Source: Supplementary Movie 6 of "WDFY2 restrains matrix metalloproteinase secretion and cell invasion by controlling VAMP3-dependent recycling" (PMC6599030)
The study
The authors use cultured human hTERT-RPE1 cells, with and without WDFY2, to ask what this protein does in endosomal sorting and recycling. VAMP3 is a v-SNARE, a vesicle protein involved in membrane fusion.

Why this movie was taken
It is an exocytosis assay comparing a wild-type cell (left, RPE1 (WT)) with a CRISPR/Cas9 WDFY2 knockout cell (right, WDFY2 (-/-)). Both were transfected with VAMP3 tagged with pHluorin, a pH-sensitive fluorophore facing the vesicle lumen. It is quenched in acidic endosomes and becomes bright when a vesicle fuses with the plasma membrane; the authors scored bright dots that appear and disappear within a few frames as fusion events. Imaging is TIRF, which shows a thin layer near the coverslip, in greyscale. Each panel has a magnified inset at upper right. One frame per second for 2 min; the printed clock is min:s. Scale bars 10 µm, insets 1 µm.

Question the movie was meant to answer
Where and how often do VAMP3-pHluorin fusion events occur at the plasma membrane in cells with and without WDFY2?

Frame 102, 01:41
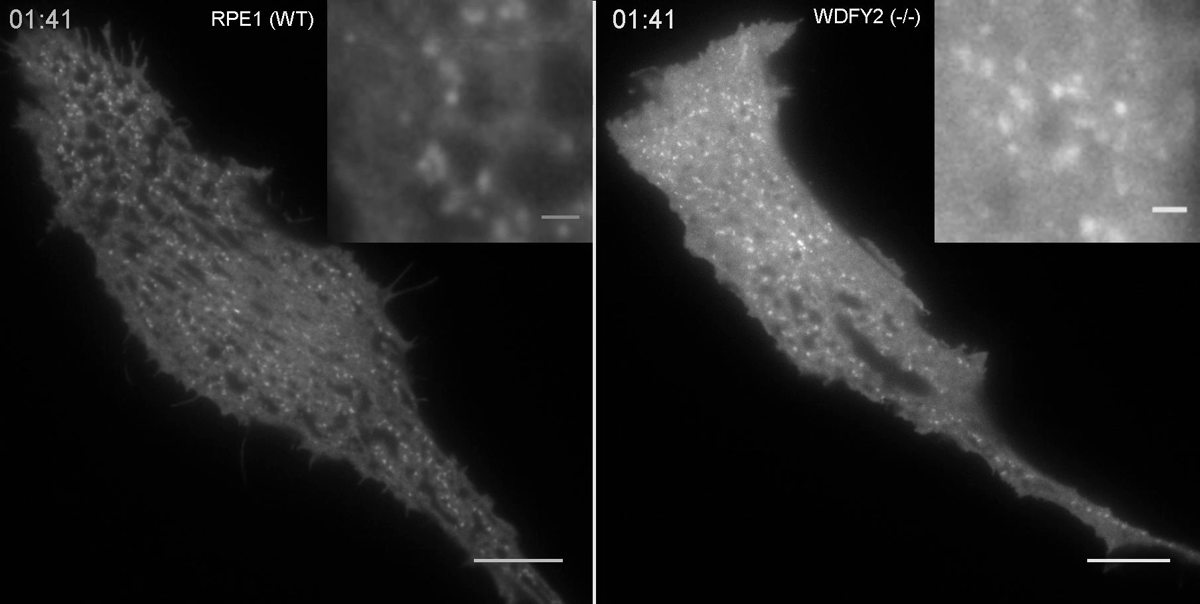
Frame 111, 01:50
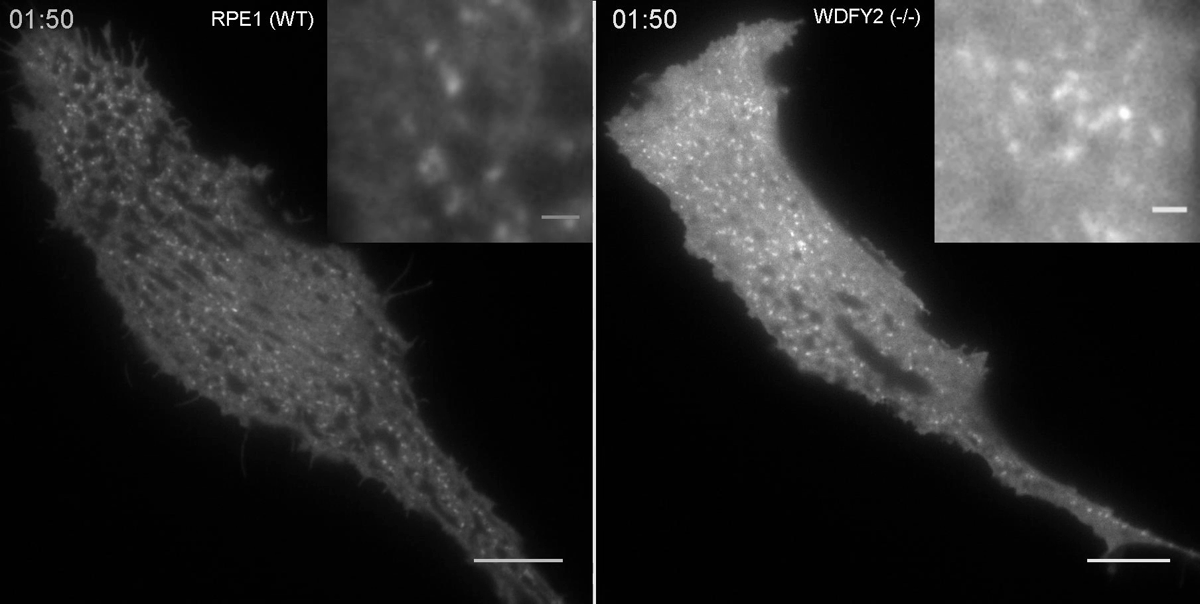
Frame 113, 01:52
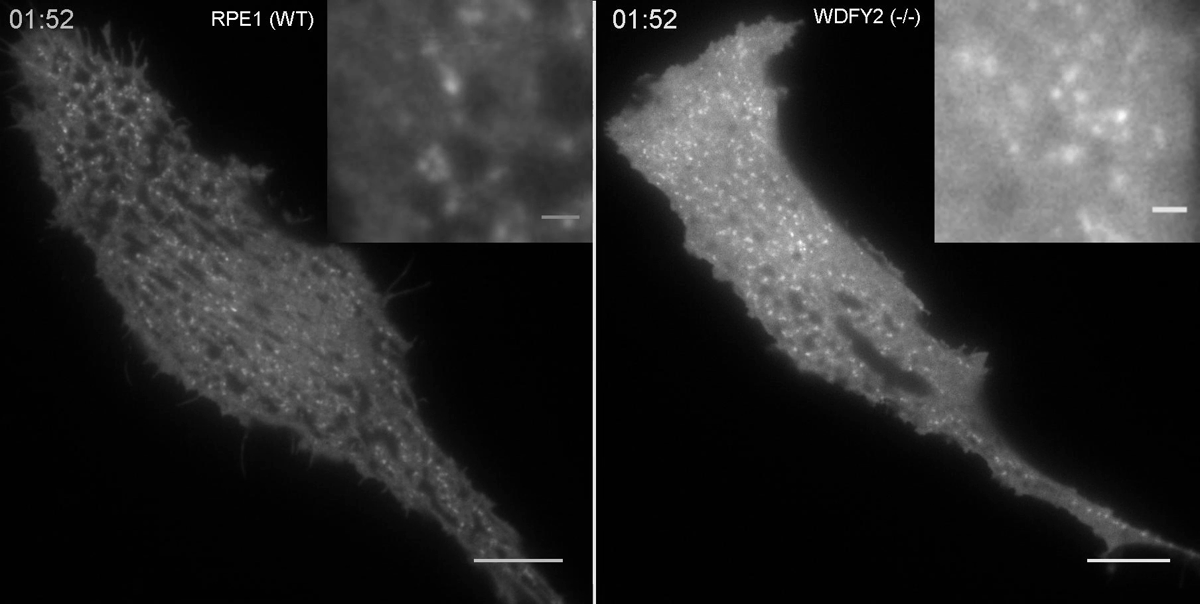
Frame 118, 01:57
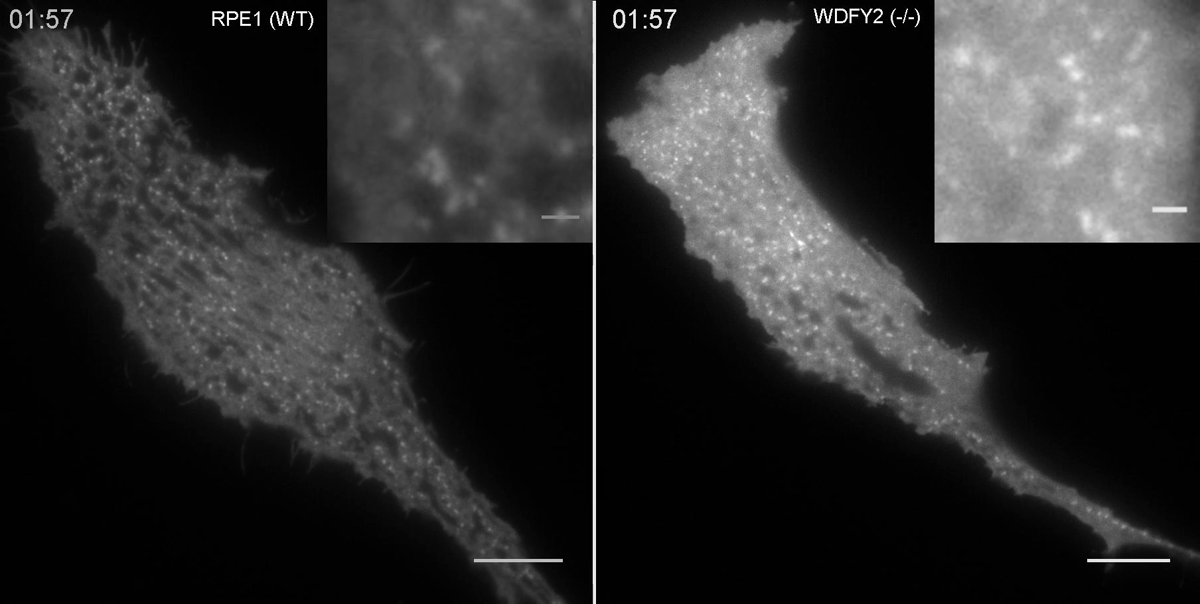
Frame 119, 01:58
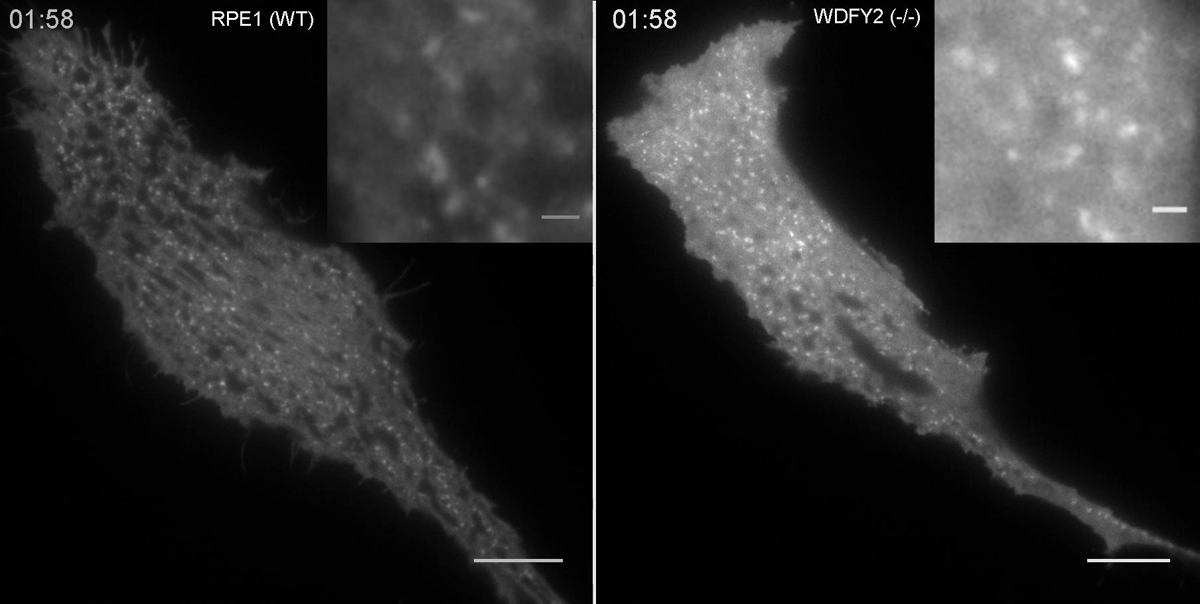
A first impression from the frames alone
The largest flash starts where a long-lived VAMP3 spot faded four seconds earlier, and leaves a long-lasting remnant. In the frames, a spot near the cell edge stays visible from about 01:03 to 01:40. A spot is then seen about half a micrometre away at 01:41 and has faded by 01:42. The intense 01:46 patch appears within a few tenths of a micrometre of that 01:41 spot. It narrows to a rod about 1 µm long, halves by 01:49 and leaves a shape-changing remnant past 01:58. Acidification quenches pHluorin and fusion restores it, which is known. My inference is that one lingering endosome acidified or sank and then opened to the surface, so a whole tubular endosome, not a small carrier, may have emptied partially. An unrelated carrier fusing nearby, or a tubule swinging into the TIRF layer, would look similar.

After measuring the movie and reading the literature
A big flash beside a wandering VAMP3 spot
In one cell lacking WDFY2, the largest VAMP3 flash (one event) appeared within half a micrometre of a small VAMP3 spot that had wandered there for about 40 seconds and was still visible just before; the flash is probably delivery to the cell surface, but nothing shows that the spot switched off and reopened.

What cannot be tested comes first. One colour at one frame per second cannot say whether a compartment acidified, opened, or was replaced by another. There is one such event in one knockout cell, and none like it among the 12 largest rises of the one other surface movie. The whole-endosome reading therefore stays unproved.

VAMP3 carrying a pH-sensitive tag is dim in acidic endosomes and brightens at the surface. At 01:46 the knockout cell shows its largest one-second rise, in both inset and main panel. The patch becomes a rod about 1 µm long and its excess halves in three to four seconds. The peak is clipped, and the wild-type cell has larger flashes relative to background.

Is it fusion? Protein released at the surface should spread sideways. In a spot-free ring 0.7-1.04 µm away, light rose while 151 other places fell slightly, across the rod as well as along it. Three plain jumps of the spot give nothing. Three results weaken this. At this site the split rings rank only second and fourth of 111 onsets. The ring is as bright ten seconds later. A moving wild-type rod scores as high, and only 4 of 13 evaluable flash-like rises pass the 99th percentile. So delivery to the surface is favoured, not shown.

The 'fade and reopen' sequence is weaker. The long-lived spot hops among nearby sites. Its last position empties in the second that an equal spot appears 0.6 µm away. Such paired loss and gain is commoner than by shuffling (5 of 13 v 2.5), which suggests one moving spot, although this hop exceeds its earlier maximum of 0.39 µm. The spot dims but stays detectable, and one second before the flash a spot sits half a micrometre from the brightest point, just where the compact end of the remnant is later. Part of the remnant may thus be older than the flash. Closeness is little evidence, since a spot lay within 0.58 µm of this place in 76-83% of comparable five-second windows.

The paper counts flashes and reports rates; Figs 5, 6 and 10 and the supplements searched do not describe this sequence. The nearest known work, PMC4217495, shows in neurons, with two colours and bafilomycin, that carriers release partly, close and reopen at one place, and proposes endosome-linked tubules. What would be new is only a VAMP3 example in an RPE1 cell. I favour a carrier fusing beside a resident spot at about 50%, with movement into the TIRF layer at 25% and the first reader's reading at 20%. Nothing links it to WDFY2 loss.

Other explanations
1. The first reader's reading (about 20%): the lingering endosome, or a tubule attached to it, opened and emptied partly. For: place, a spot one second before, ~1 µm rod, remnant ending near the old site; partial release, re-acidification and reopening are known in neurons. Against: no full fading; dimming may be depth or movement; closeness is expected from a resident spot; 0 of 1 other movie. Quenching and reopening untested.

2. Tubule or vesicle swinging into the TIRF layer, no fusion (about 25%). For: rod shape that changes; a moving wild-type rod gives the same ring value; late ring rise unrelated to release. Against: ring rises across the rod too; three plain jumps of the spot (frames 67, 90, 102) give ring values at the 54th, 61st and 31st percentiles.

3. Artefact: drift, focus, splice, display (about 5%). Against: drift 0.1 px at frames 101-102; far regions do not rise with the flash. Clipping and compression blunt the peak and could add a weak halo.

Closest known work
Nearest: PMC4217495 (opened as passages; Roman-Vendrell 2014). Same: pHluorin TIRF; persistent events that keep cargo, close, re-acidify and reopen at the same place; lateral spread; tubules connected to endosomes offered as one possibility. Differs: neurons, receptors, bafilomycin and dual-colour evidence. Left as new: only a possible single example with VAMP3 in an RPE1 knockout cell, with a visible spot before the flash; mechanism unproved.

PMC6705249 (Jullie 2014, known from its citation in PMC4217495; not openable): recycling endosomes rapidly close the fusion pore in dendrites.

PMC10161044 (opened as passages): early endosomes fuse with the surface after wounding, through VAMP2, with few VAMP3 events. Same: whole endosomes can fuse. Differs: injury, HUVEC.

PMC4571095 (opened as passages): VAMP2, not VAMP3, is the main SNARE for transferrin-receptor vesicle fusion in HeLa; no flash shape in passages read.

PMC8551197 (opened as passages): VAMP3 and BDNF release in astrocytes; no partial fusion found.

PMC5525284 (not opened, search abstract only): model of diffusion after fusion in TIRF.

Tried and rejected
- Drift or splice at the event: none found.
- Unmasked sum out to 1.45 µm looked conserved, but later spots fall in the ring; repeated with spots masked. The late rise after frame 114 rules out fitting a diffusion constant.
- Ring as a proof of fusion: rejected as only supportive, because this site ranks second and fourth of 111 when split by direction and a moving wild-type rod scores the same.
- Random-place chance (3-6% for a bright spot) as evidence for a link: rejected; the same-site chance is 76-83% at 0.58 µm.
- A general rule that flashes follow spots: at most slight.
- Knockout-specific rods: rejected, wild-type rods exist.
- Matching to a circle in Fig. 5c: not possible.

